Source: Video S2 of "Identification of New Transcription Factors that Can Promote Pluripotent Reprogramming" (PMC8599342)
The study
The authors compare chromatin accessibility and gene expression in human urine cells and H1 embryonic stem cells to pick candidate transcription factors, add these to a reprogramming cocktail, and test the resulting iPSC lines, including by directing them towards heart muscle cells in culture.

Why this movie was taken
It is one of five movies, one per cell line, of cultures at day 15 of an albumin-free cardiac differentiation protocol (GiWi2: CHIR99021, then IWP2). This one shows UiPSCs, the comparison line made from urine cells with the standard episomal cocktail (OCT4, SOX2, KLF4, SV40LT plus the miR-302-367 cluster) and no added candidate factor. Single panel, apparently transmitted light; no fluorescent marker is mentioned, and colour reports no molecule. The frames carry no label, clock or scale bar; frame interval and scale are not stated.

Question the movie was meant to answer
At day 15 of the protocol, do the cells in this culture show any movement, and if so, where in the field and with what pattern over time?

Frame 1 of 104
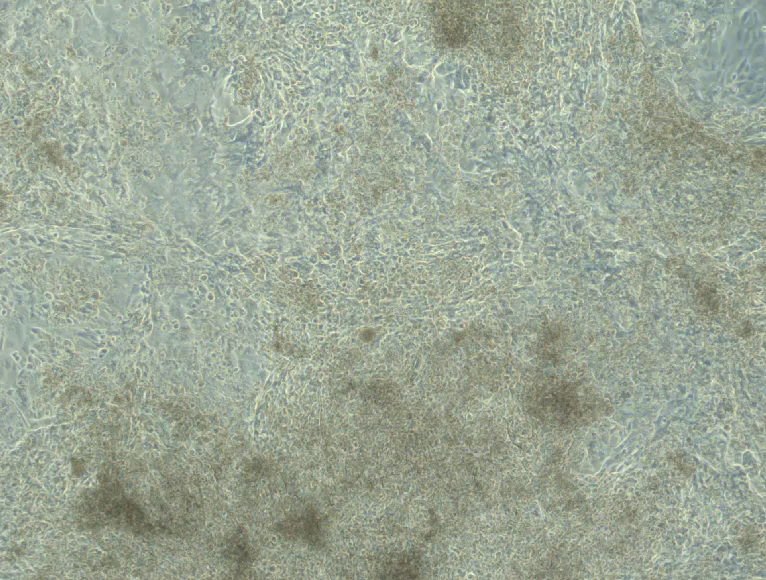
By day 15 this culture is a mixed, uneven tissue rather than a uniform sheet. It descends from urine-cell iPSCs that were pushed toward heart muscle in two steps: CHIR99021 blocks GSK3 and so raises Wnt/β-catenin signalling, which drives pluripotent cells toward mesoderm, and IWP2 then blocks Porcupine and Wnt secretion, which favours cardiac fate. In other pluripotent lines, cardiomyocytes made this way often beat spontaneously by this age. Membrane currents and calcium release from internal stores set the rhythm, calcium engages the sarcomeres, and gap junctions spread excitation so that connected cells shorten together and tug on passive neighbours.

Here the cells have piled into a broad, crowded mat with dense clumps thick enough to block transmitted light, while at its margins they thin to a flatter layer with spread or elongated cells, perhaps fibroblast-like or other non-muscle cells. Strands of aligned cells run between some regions. The small round bright bodies are probably loosely attached or dying cells.

Shape alone cannot identify cardiomyocytes without a marker, and one frame cannot show contraction. The test is whether patches shorten and relax repeatedly, whether they do so in step, and whether thick and thin regions differ.

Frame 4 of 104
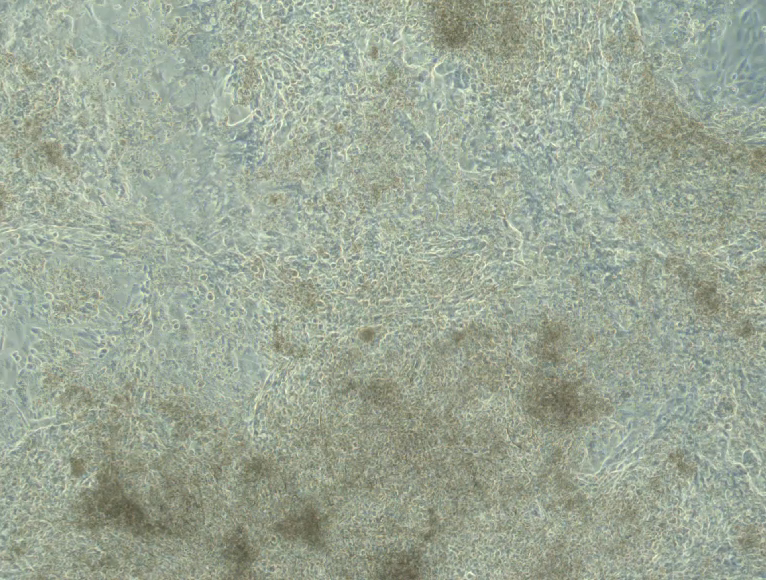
Part of the tissue is already moving, although nothing yet shows a full contraction and recovery. The branching strand and the aligned cells beside it glide together a short way from the thick mat, by less than a tenth of the small aggregate's width. The crowded tissue beyond the strand shifts further in the same general direction. The aggregate at the mat's edge and the densest clumps hardly move, and the far flat sheet of spread cells stays still, which rules out drift of the whole dish.

A shift shared by neighbouring cells over so few frames suits tissue being pulled better than crawling, in which cells would go their own ways. If cardiomyocytes lie here, the cause could be their own shortening, as calcium engages the sarcomeres, or elastic recoil as calcium is cleared and a previous beat ends. The direction alone cannot separate these. A return of the same landmarks would favour beating; a one-way shift would not.

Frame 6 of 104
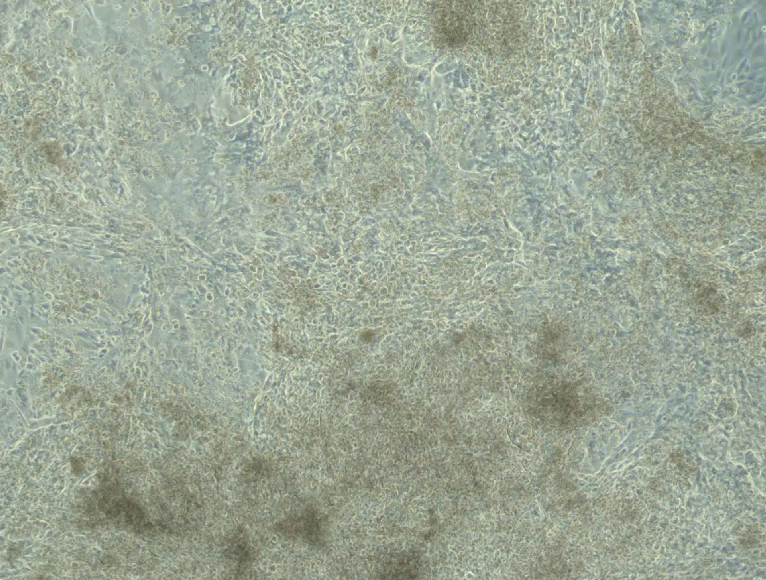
The aligned band is being stretched: its mat side is now pulled toward the mat while its far side has yet to follow. The aggregate at the mat's edge first stays nearly still, then moves toward the mat by about a tenth of its own width, and begins to flatten. The branching strand is only starting to turn back in the same direction, so the gap between strand and aggregate widens. Thinner tissue flanking the mat beside the pale pocket and the outlying tissue near the long strands also shift, so the motion is not limited to this band. The far flat sheet stays still.

A local, coordinated pull suits muscle better than crawling cells. Two sources are possible: cardiomyocytes under the mat's edge may be shortening and drawing the band out, or cells in the band may be relaxing as calcium returns to stores, letting tense neighbours pull them longer. In both cases the aggregate could be passive cargo. A beat still needs a return of these landmarks.

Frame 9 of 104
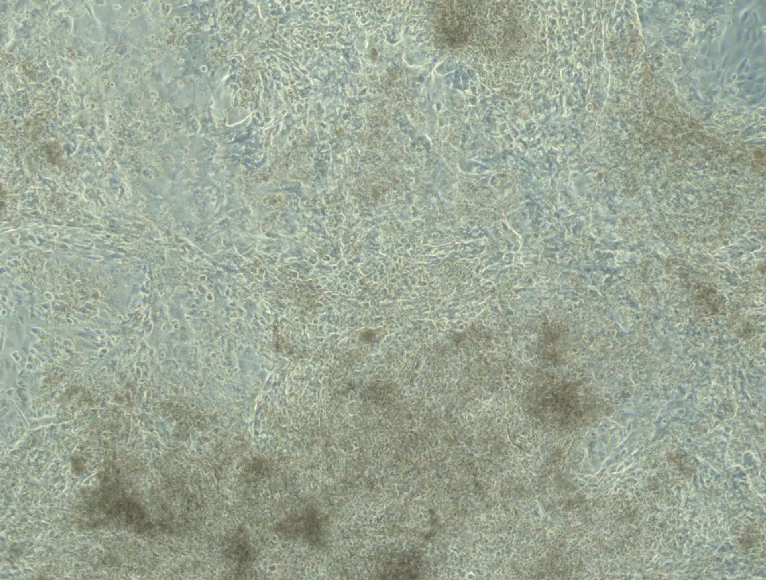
The band passes its longest state and then shortens abruptly, the strongest sign of muscle so far. The aggregate travels further toward the mat, flattens, and in the last step turns back. The branching strand follows it toward the mat one to two frames later, so the two landmarks close on each other and the aligned cells between them crowd together. This crowding explains why the bundle loses its open, bright-edged look.

Shortening of a band whose cells keep their neighbours fits sarcomeres engaged by calcium, or release after being stretched by stronger tissue elsewhere. The delay from aggregate to strand could come from excitation spreading cell to cell through gap junctions, or from force passing through slack tissue; transmitted light shows neither voltage nor calcium. In human iPSC-cardiomyocyte sheets on stiff plastic, cells that pull harder stretch weaker neighbours during the same beat (PMC9299844), so lengthening here need not mean rest. The aggregate's return has begun but is not complete.

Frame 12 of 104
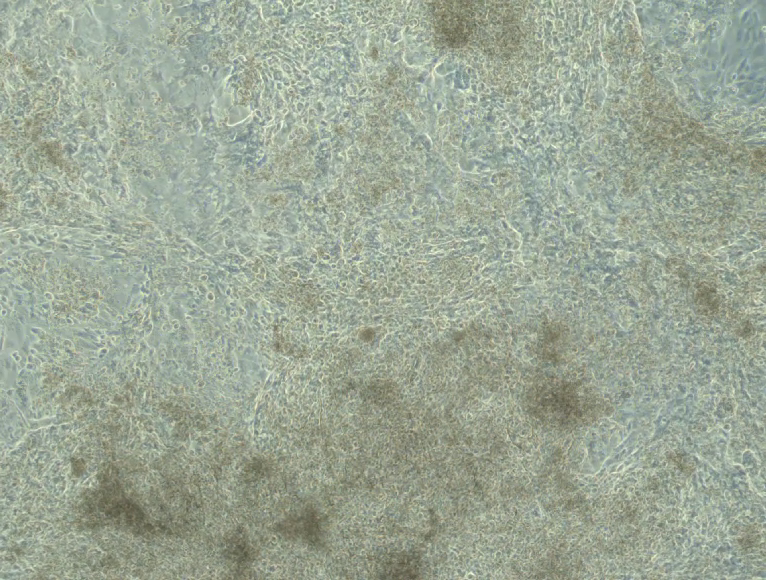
The tissue completes one cycle of movement: the aggregate returns to where it began, so spontaneous beating is now the best explanation. It backs away from the mat step by step and becomes rounder. The branching strand follows later and is still travelling back, while the aligned band remains at its shortest. The crowded tissue beyond the strand recovers at the same time, and the far flat sheet stays still.

Shift and return of the same cells, with the same neighbours, fits sarcomere shortening against elastic attachments followed by recoil as calcium is pumped back into stores. Crawling would not bring cells back, and refreshed compression would not produce a smooth return over several frames. The staggered timing suggests that the regions are linked, electrically or by passive pull.

Which extreme is contraction is uncertain. The band is shortest with the aggregate away from the mat, so for these cells that position may be the contracted one, even though it could be rest for cells beneath the mat's edge.

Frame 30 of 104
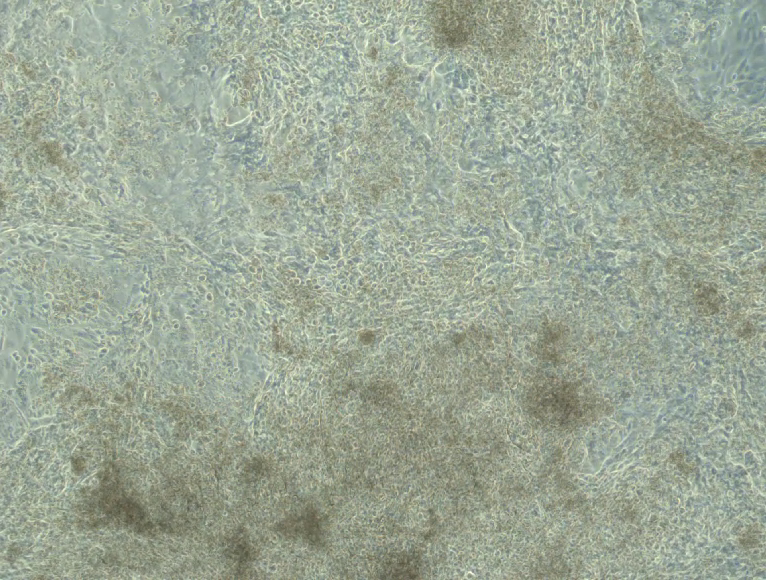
The beat repeats at a steady pace, as expected of cardiomyocytes driven by regular spontaneous excitation. The aggregate swings toward the mat, back, and toward it again, peaking at about frame 19 and close to its next peak at frame 30, so one cycle takes 11 to 12 frames. Each swing covers about a fifth of its width, and it flattens each time it nears the mat. The branching strand follows one to two frames later, and the aligned band is long at frame 30 where it was short at frame 12.

The movement is broad. The crowded tissue beyond the strand makes the largest swings, and thinner tissue flanking the mat beside the pale pocket, and outlying tissue along the long strands, move once per cycle. The dense mat moves much less, perhaps because thick, anchored tissue resists the pull or contains fewer contractile cells. Only the far flat sheet and the thin sheet beside the mat look still.

A fixed order within each cycle favours linked tissue over independent beating patches. Gap-junction coupling is likely but not shown.

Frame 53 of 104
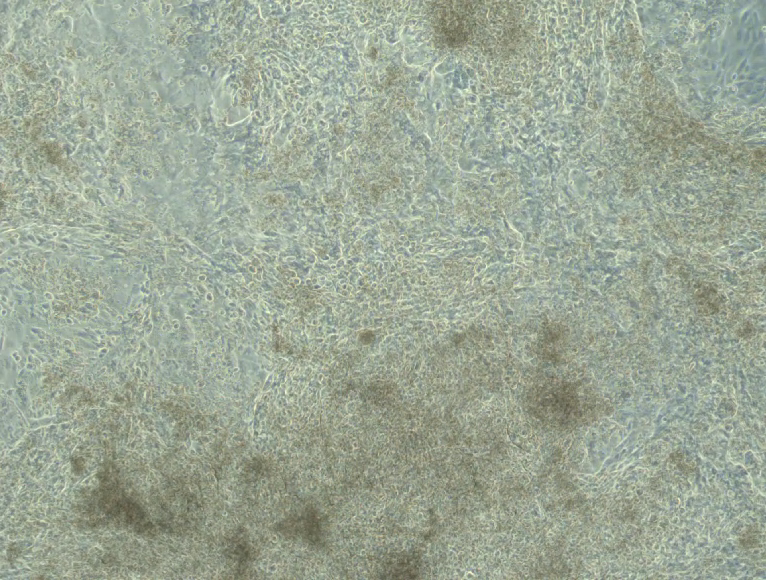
The main beat continues without change, but one outlying region misses a beat. The aggregate, aligned band and strand complete two more cycles at the same spacing, with the aggregate near the mat at about frames 31, 42 and 54, and with the same delay from aggregate to strand. Their travel does not grow or fade, so sarcomere shortening and recovery are being renewed reliably.

The outlying tissue along the long strands, across a pale thin area from the band, moved with the earlier beats. From about frame 37 to 46 it stays near one extreme, moving about a third of its usual distance while the band makes a full swing, then joins the next beat. Because only this region pauses, a recording fault is unlikely. Excitation may have failed to cross poorly coupled or non-muscle cells, or reached cells still refractory from the previous beat; loss of mechanical pull is less likely, since the band moved normally. A calcium or voltage dye would decide.

The far flat sheet remains still.

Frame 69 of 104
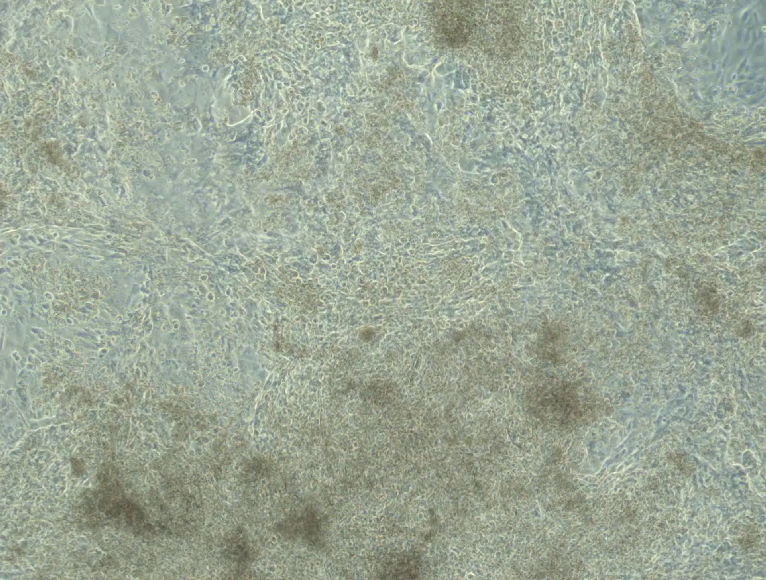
The tissue keeps its rhythm, and the outlying region that missed a beat has rejoined it. The aggregate peaks toward the mat at about frames 54 and 65 and is close to its far position at frame 69, rounder again. The outlying tissue along the long strands swings at about frames 52 and 66, so its earlier pause was a brief failure rather than lasting damage.

The aligned band lengthens gradually and shortens abruptly, mostly within two or three frames, as the aggregate leaves the mat. Contraction in heart muscle is commonly faster than relaxation, so the band is probably contracting as the aggregate moves away. Release after a pull from the neighbouring mat, whose upper part is shortest when the aggregate is close, remains possible. Different regions appear to take turns in being short and stretched, as on stiff plastic in other iPSC-cardiomyocyte sheets (PMC9299844).

The aggregate divides its time fairly evenly between the two halves of its path, so no long rest is apparent. There is no tearing, detachment or progressive shortening.

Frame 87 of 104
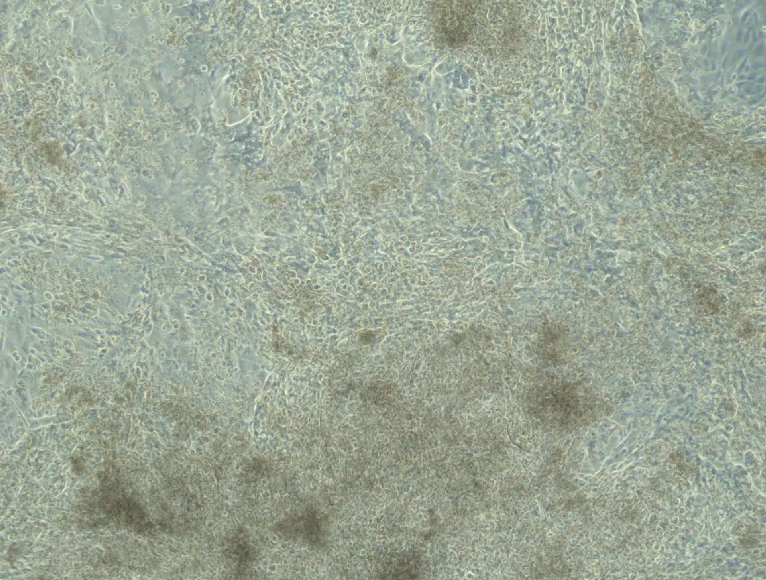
The beat goes on with the same timing and reach, now with all moving regions taking part. The aggregate peaks toward the mat at about frame 77, moves away by frame 82, and is almost at its next peak and flattened at frame 87. The branching strand follows one to two frames later, and the crowded tissue beyond it slightly later still. The outlying tissue along the long strands moves with each of these beats.

This repeated order, from aggregate to strand to tissue beyond, could mark excitation spreading across a connected sheet. It does not prove that direction, because in another iPSC-cardiomyocyte sheet one-way electrical spread still gave contraction starting at several sites (PMC7511828).

The movement is nearly continuous: the aggregate is on the mat side of its path for about half the cycle. The flattening comes with each approach, so it is a passing change of shape or tilt, possibly forced on passive cargo. The densest mat moves little and the far flat sheet not at all.

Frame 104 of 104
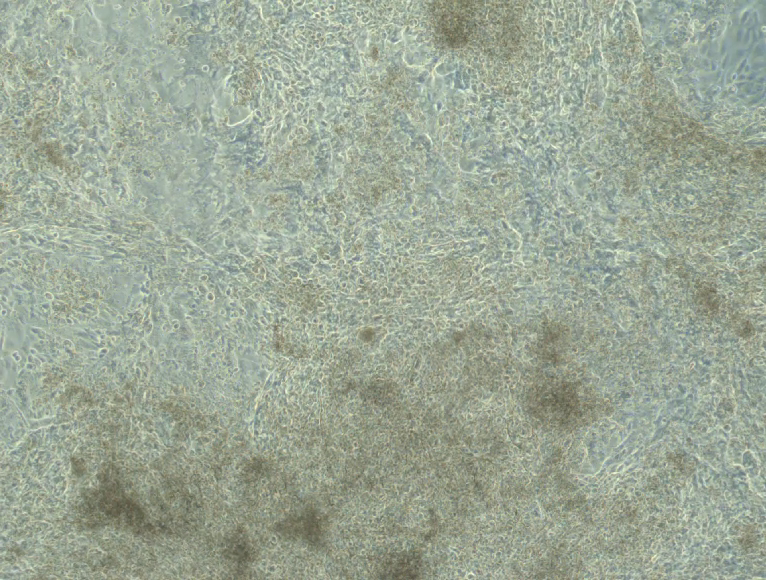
The central tissue beats to the end, while the outlying region drops a second beat. The aggregate starts near the mat, moves away by about frame 93, returns by about frame 99, and ends at frame 104 away from the mat and rounder. Across the movie this makes nine swings, one every 11 to 12 frames, with no fading or growth. At the end the strand is still travelling back, the same short delay seen in every cycle, so its lingering bend is a matter of timing rather than incomplete recovery.

The outlying tissue along the long strands again stays near one extreme, from about frame 93 to 102, after following the four preceding beats. A failure repeated in the same place, with normal beats between, suggests intermittent conduction block where coupling is marginal, though only a voltage or calcium signal could confirm it.

By day 15, then, this UiPSC culture moves rhythmically over most of the field. Spontaneously beating cardiomyocytes are the most likely source. The movie cannot count or identify them, or give beats per minute.

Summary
This culture descends from urine-cell iPSCs steered toward heart muscle by raising Wnt signalling and then blocking it. By day 15 it is a mixed tissue: a thick, clumped mat, crowded aligned cells beside it, and thinner sheets of spread cells. Most of it moves rhythmically, most likely because cardiomyocytes beat spontaneously: calcium release shortens sarcomeres, and attached neighbours are stretched and recoil.

The tissue is already moving in frames 1 to 4. The small aggregate at the mat's edge goes toward the mat until frame 8 and is back by frame 12, completing one cycle. Eight more swings follow at an even spacing of about 11.5 frames. Frames 30, 53 and 87 catch the aggregate near the mat; frames 1, 12, 69 and 104 catch it away. The aligned band is long in the first state and short in the second, so contraction cannot simply be assigned to the approach. Outlying tissue along the long strands misses two beats. The layout does not change, and elapsed times are unknown.

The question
Yes, the cells move, over most of the field. The largest swings are in the crowded tissue beyond the branching strand, followed by the aligned band, the aggregate (about a fifth of its width) and thinner tissue flanking the mat beside the pale pocket. The dense mat moves little; the far flat sheet and the thin sheet beside the mat are nearly still. The pattern is regular and nearly continuous, without long rests, and follows a fixed order: aggregate, strand one to two frames later, then the tissue beyond. The kymograph's small steps near the clump are this same beat. The movies of H1 cells and of the TEAD4 and ZIC3 lines also show coordinated motion; here the typical travel within the frame is close to that of H1 and smaller than in those two lines, but scale and frame interval are unknown, so strength and rate cannot be compared. Cell identity and beats per minute remain open.

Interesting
First, the outlying tissue along the long strands drops a beat at about frames 37 to 46 and again at 93 to 102, while the centre beats normally. I am fairly sure of the missed movement, less sure that it is intermittent conduction block. Voltage or calcium imaging, with connexin-43 and troponin T staining, would test it.

Second, regions take turns in shortening and stretching. The aligned band shortens quickly as the aggregate leaves the mat, while the upper mat is shortest when the aggregate is close. Stronger cells may stretch weaker ones, as reported on stiff surfaces (PMC9299844), or excitation may reach regions at different times. I am sure of the alternation, unsure of its cause. Calcium imaging with motion tracking, or the same cells on soft gel, would separate these.

Third, the aggregate flattens each time it approaches the mat and rounds each time it leaves. It may be squeezed or tilted by muscle beneath it. I am fairly sure of the shape change, unsure of its cause. Focal stacks through a beat, or blebbistatin to stop myosin, would test this.

